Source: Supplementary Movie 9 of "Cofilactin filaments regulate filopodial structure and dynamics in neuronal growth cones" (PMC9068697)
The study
The authors use cryo-electron tomography and fluorescence imaging of cultured rat hippocampal neurons to study how the actin-binding proteins cofilin and fascin are arranged in growth cone filopodia, and how this relates to filopodial movement.

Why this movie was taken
It is one of several zoomed-in live views of filopodia, cropped from a whole-cell recording. The neuron, from embryonic day 18 rat hippocampus, was transfected to co-express tdTomato-Lifeact (a peptide that binds filamentous actin, pseudocoloured green) and EGFP-cofilin (human wild-type cofilin, pseudocoloured red); overlap looks yellow to orange. No drug treatment is described. Single merged panel, Zeiss Airyscan 2 super-resolution, 40x dipping objective, room temperature. Images were taken every 3 s; the full recording lasted 10 min and this clip has 44 frames. It should cover about 2 min if every image was kept, but this is not stated. No clock or scale bar is seen in the first and last frames.

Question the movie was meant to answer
How, if at all, do the shape and position of the filopodium change over time, and where along it are the actin and cofilin signals?

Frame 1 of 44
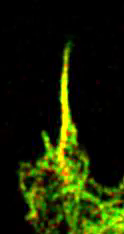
This growth cone, the motile exploratory end of a hippocampal neurite, has sent out one long filopodium from a mesh of actin. Filopodia normally contain parallel actin filaments with barbed ends at the tip, cross-linked by fascin. Filaments assemble at the tip while retrograde flow carries them toward the growth cone, where disassembly recycles the subunits; the balance sets filopodial length. Cofilin binds along filaments, favouring ADP-actin, twists them more tightly and can sever them at boundaries between decorated and bare stretches. Dense decoration can instead leave filaments intact. The movie asks where cofilin sits along this bundle and whether its position goes with bending, sideways movement or length change.

At the start the filopodium is extended and nearly straight, so its bundle is probably still stiff. EGFP-cofilin already overlaps Lifeact along most of the shaft, and its share rises where the bundle roots into the growth cone. The thin, faint tip is mainly Lifeact, consistent with newer actin that has little cofilin. Around the root, the mesh, a small side veil and a short neighbouring protrusion are mostly Lifeact-rich, with scattered cofilin spots. Lifeact and cofilin can compete for actin, so a cofilin-dominated stretch need not lack filaments, and overlap alone cannot distinguish bound from soluble cofilin.

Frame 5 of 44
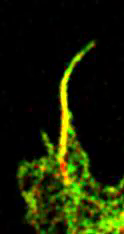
The filopodium bends sideways in its distal half while its lower shaft stays nearly straight and anchored. The curve builds in the same direction, from a slight tilt to a smooth hook, within about 12 s if every image was kept. The smooth arc suggests a bundle flexing as a continuous rod rather than snapping. The distal shaft is thinner and so probably contains fewer filaments, making it more compliant. The bending force is not visible; torque or uneven pull passed up from the root, compression, or fluid drag could all contribute. Any gain in length is small and uncertain, because the faint tip may simply have moved into focus.

Cofilin does not gather at this bend. The curved part remains Lifeact-rich with some cofilin, whereas the root's patchy cofilin becomes a more continuous cofilin-dominated segment, strongest at the end of the interval. Actin signal continues on both sides of that segment, so the bundle has not visibly been cut. Whether cofilin there alters how the root transmits force remains open.

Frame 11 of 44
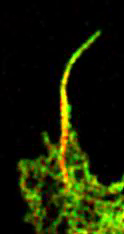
The filopodium's lower shaft becomes cofilin-dominated mainly because its Lifeact signal falls. Over about 18 s Lifeact there drops by about a quarter, with one sharp step halfway through, while EGFP-cofilin, already near the top of its displayed range, does not rise. In purified actin, Lifeact competes with cofilin for an overlapping site (PMC7717565), so denser cofilin decoration probably displaces the probe, with any cofilin gain hidden by the bright display. Loss of some filaments would also dim Lifeact, but should dim cofilin too. The Lifeact-poor stretch spreads outward from the root, against expected retrograde flow, so it points to a local change in the bundle rather than transport from the tip. Its outer edge is patchy and fluctuates. The shaft remains continuous, so there is still no sign that it has been severed.

The distal shaft first bends further, carrying the tip sideways, then partly straightens and swings back, so the bend is reversible flexing of an intact bundle. The filopodium also lengthens by about 6%, consistent with assembly at the tip, although movement into focus could contribute. The bend stays beyond the most cofilin-rich segment, so cofilin enrichment does not mark the flexing site. The root shows little sideways movement.

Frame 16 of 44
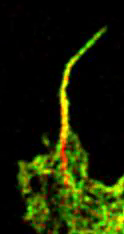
The filopodium now concentrates its curve into a tighter distal corner and a lower kink, with a nearly straight segment beyond the corner, within about 15 s. A uniform elastic rod would tend to curve more evenly, so the bundle is probably more compliant at these two places, perhaps because it has fewer filaments or local defects. Lifeact continues through both, so the bundle has not visibly broken. The filopodium lengthens by about another 4% as the tip moves out along the same line, consistent with assembly outpacing retrograde flow, although focus could contribute.

The Lifeact-poor stretch of the lower shaft deepens to about half its starting Lifeact signal, while cofilin stays bright. This fits filaments still present but heavily decorated with cofilin, which would exclude Lifeact, although some filament loss could contribute. The stretch no longer spreads outward. Cofilin-rich patches appear intermittently just rootward of the corner, but they flicker, so they do not establish that cofilin causes the bend. The root barely moves sideways. The short neighbouring protrusion shrinks to a faint remnant, probably by retracting, or perhaps by leaving focus.

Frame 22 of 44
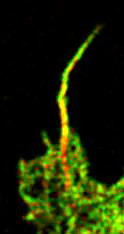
The filopodium's bundle is probably being carried toward the growth cone while new actin is added at its tip. Two bends, the distal corner and a lower kink, both shift rootward by similar amounts over about 18 s and keep roughly the same spacing, as marks on a flowing bundle would. The filopodium keeps nearly the same length, so the segment beyond the corner grows: assembly approximately balances retrograde flow. A bending wave travelling rootward could look similar.

The distal corner opens, swinging the outer shaft slightly back, while the lower kink sharpens, so bending becomes shared between two sites. Both keep Lifeact signal and show no lasting cofilin enrichment.

The Lifeact-poor, cofilin-dominated stretch in the lower shaft also moves rootward, by a distance comparable to the bends. This third mark moving the same way supports transport of the bundle, with cofilin decoration at least partly carried along by the filaments, although Lifeact rebinding at the outer edge could contribute. The bundle's inner end drifts slightly deeper but moves less than the bends, as expected if filaments are dismantled there. The short neighbouring protrusion persists and extends slightly again, so its earlier shrinkage was not complete retraction.

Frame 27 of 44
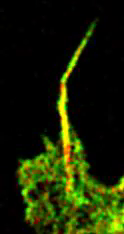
The filopodium's root, still until now, begins to move sideways by about half a shaft width, toward the side to which the tip is bent, and the bent foot of the bundle straightens. This tilts the lower shaft the opposite way, so movement of the base probably helps to bring the outer segment back toward the axis, as a lever would. Opening of the bends contributes too. The movie does not show what pulls the root.

Both bends keep shifting rootward by similar amounts over about 15 s, while the filopodium's total length barely changes. The segment beyond the corner therefore grows at about the rate the bundle is carried in: tip assembly still roughly balances retrograde flow, and the tip's greater reach comes mainly from straightening. The distal corner sharpens from a rounded arc to a hinge, while the lower kink relaxes, so bending is redistributed along a continuous bundle. Cofilin-rich spots appear just rootward of the corner intermittently, too briefly to assign them a cause.

Lifeact recovers in the lower shaft without a loss of cofilin, making it more evenly mixed as the Lifeact-poor stretch passes deeper. This fits less densely decorated filaments arriving by flow, although cofilin release could look similar. The bundle's inner end drifts about a third as far as the bends.

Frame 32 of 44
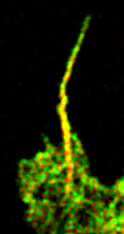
The filopodium straightens its distal corner and swings its tip back toward the shaft's axis. The corner first softens from a hinge into an arc while the tip largely holds its sideways position; most of the swing comes in the last 6 s or so, if every image was kept. That quick loosening suggests a compliant site rather than a permanent break. The lower kink sharpens again, with a small jog above it, so bending shifts rootward along a continuous bundle. Both bends creep rootward and the segment beyond them lengthens slightly, consistent with continuing flow and tip assembly, though straightening explains some of the tip's extra reach.

Cofilin remains richest at the root, but the peak shifts deeper into the growth cone as the lower shaft becomes more evenly mixed. This fits bound cofilin moving with filaments, although binding and release could look similar. Lifeact briefly dims at one cofilin-rich spot but recovers within about 3 s, so lasting severing is not evident. The bundle's inner end stays put.

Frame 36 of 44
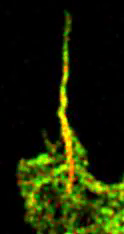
The filopodium swings its outer segment almost back to the shaft's axis, pivoting on a corner that nearly straightens. It holds its slant for about 6 s (if every image was kept), then its faint end hooks in the direction of travel before the segment completes most of the swing in the last 3 s. Drag on a passively carried tip would tend to make it lag, so bending within the outer bundle may contribute. The segment gains little contour length; its greater reach comes mostly from straightening. The lower kink persists and creeps rootward, consistent with continuing flow.

Cofilin again forms a more continuous enriched stretch from the root into the lower shaft, so its inward shift was not steady. A smaller cofilin-rich patch beyond the corner lasts through the swing, but does not establish a cause.

Beside the root, the mesh condenses into a Lifeact-rich oblique band meeting the shaft. It could be an actin arc that helps anchor the bundle, whose inner end stays put.

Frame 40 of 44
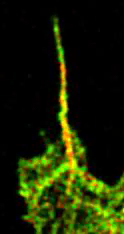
The filopodium keeps swinging the same way, carrying its tip past the lower shaft's line in steps over about 12 s. The outer segment straightens and loses its end hook, so the motion now looks more like a rod pivoting near the persistent lower kink than a travelling bend. The root is part of this motion: the cofilin-rich base moves a little farther sideways while its deep end stays put, so the base now bows opposite to its original curve. The cofilin-rich part of the bundle is therefore flexible enough to reverse its bend without breaking. The tip draws back slightly, suggesting that assembly no longer exceeds retrograde flow, though the faint end could be leaving focus.

The cofilin-enriched stretch in the straight shaft beyond the kink becomes longer, again without marking a bend. The bundle's deep end looks thin and patchy at times, but its signal rises and falls from one image to the next, so lasting filament loss is not shown.

The Lifeact-rich band consolidates into a tent-like arch whose peak meets the shaft where the root bows. Its sloping side arm lies deeper while its apex holds, as if the bundle resists the arc's inward movement, and the arch could be pulling on the root; merging bands could look similar.

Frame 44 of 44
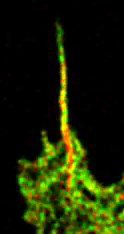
The filopodium's swing slows to its farthest point, then reverses in the last few seconds, carrying the tip slightly back toward the shaft's axis. A shallow bend in the outer shaft forms and relaxes as this happens, so the outer bundle is still flexing. The lower kink moves rootward, softens and reaches the growth cone edge, consistent with continuing retrograde flow, while the root keeps its sideways position and its reversed bow. The tip fades and the filopodium shortens by about 3% at the end, so assembly may be lagging flow, or the tip may be leaving focus.

Cofilin again dominates a nearly continuous stretch at the root, extending past the arch into the bundle's deep end, as Lifeact there dims while cofilin holds. The deep end fluctuates but refills. The arch's side arm fragments while its junction with the shaft persists, so the arch is probably not a lasting anchor. Lifeact reconnects the neighbouring protrusion to its base without clear lengthening.

Overall, cofilin stayed bright along the root and lower half of an unbroken bundle. The sharp bends formed farther out, but the cofilin-rich root itself shifted sideways and reversed its gentle curve as the tip swung back. Cofilin could therefore influence the base mechanically, but this movie cannot establish that it drives the swings.

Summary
A filopodium's actin bundle is generally sustained by tip assembly, rearward flow and disassembly near its root. Here (images 3 s apart; the clip keeps step with the whole-cell recording), the filopodium began nearly straight and bent sideways into a smooth distal arc by about 30 s. It lengthened by about a fifth by 45 s, then held that length until about 105 s and shortened slightly by 129 s. The arc tightened into a corner and a lower kink, which shifted rootward together at constant length, consistent with flow balanced by assembly. Lifeact in the lower shaft fell to about half by 35 to 60 s while cofilin stayed bright, and this Lifeact-poor stretch also moved rootward before Lifeact recovered. From about 65 to 115 s the root shifted sideways by one to two shaft widths and its gentle bend reversed, while the outer segment swung back to the shaft's axis and past it. The swing began to reverse in the last few seconds. The bundle stayed visibly continuous.

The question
The movie answers the descriptive question clearly for this one filopodium. It bends, swings to one side and returns past its starting axis (frames 1, 9, 27, 36, 42), lengthening early (to about frame 15) and then holding a nearly steady length. Lifeact marks the shaft and dominates the thin tip. Cofilin is bright over the root and lower half throughout; the ratio shifts toward cofilin mainly where Lifeact dims (frames 12 to 22), and smaller cofilin-rich patches lie farther out (frames 27, 36). The sharp bends are mostly beyond the most cofilin-dominated stretch, but the cofilin-rich root also moves and flexes (frames 1, 27, 40). Whether cofilin drives movement is not answered: there is no perturbation, bound cofilin cannot be distinguished from soluble, and the bright cofilin signal is near its display limit.

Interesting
First, two bends and a Lifeact-poor stretch shift rootward at similar rates between about 45 and 70 s. They are probably structural marks carried by flowing actin, which would make bends a readout of flow; I am moderately confident. Photoactivated actin or speckle imaging would show whether filaments move with them or a bending wave passes through.

Second, the cofilin-rich root shifts one way while the tip swings the other, tilting the lower shaft like a lever. A flexible base moved by the surrounding actin network, perhaps the arch, could help aim the filopodium; confidence is low to moderate, because the outer bends open at the same time. In companion clips, one cofilin-rich root folds during a sweep and another visibly breaks, so a lasting break of that kind would probably have been seen here. Laser cutting of the arch, or local cofilin inactivation, could test what moves the base.

Third, Lifeact halves in the lower shaft while cofilin holds. Lifeact and cofilin compete for actin in purified systems (PMC7717565), so dense cofilin decoration is the likely explanation, with partial filament loss an alternative; confidence is moderate. A different actin label, unsaturated cofilin imaging and a binding-deficient cofilin would serve as controls.

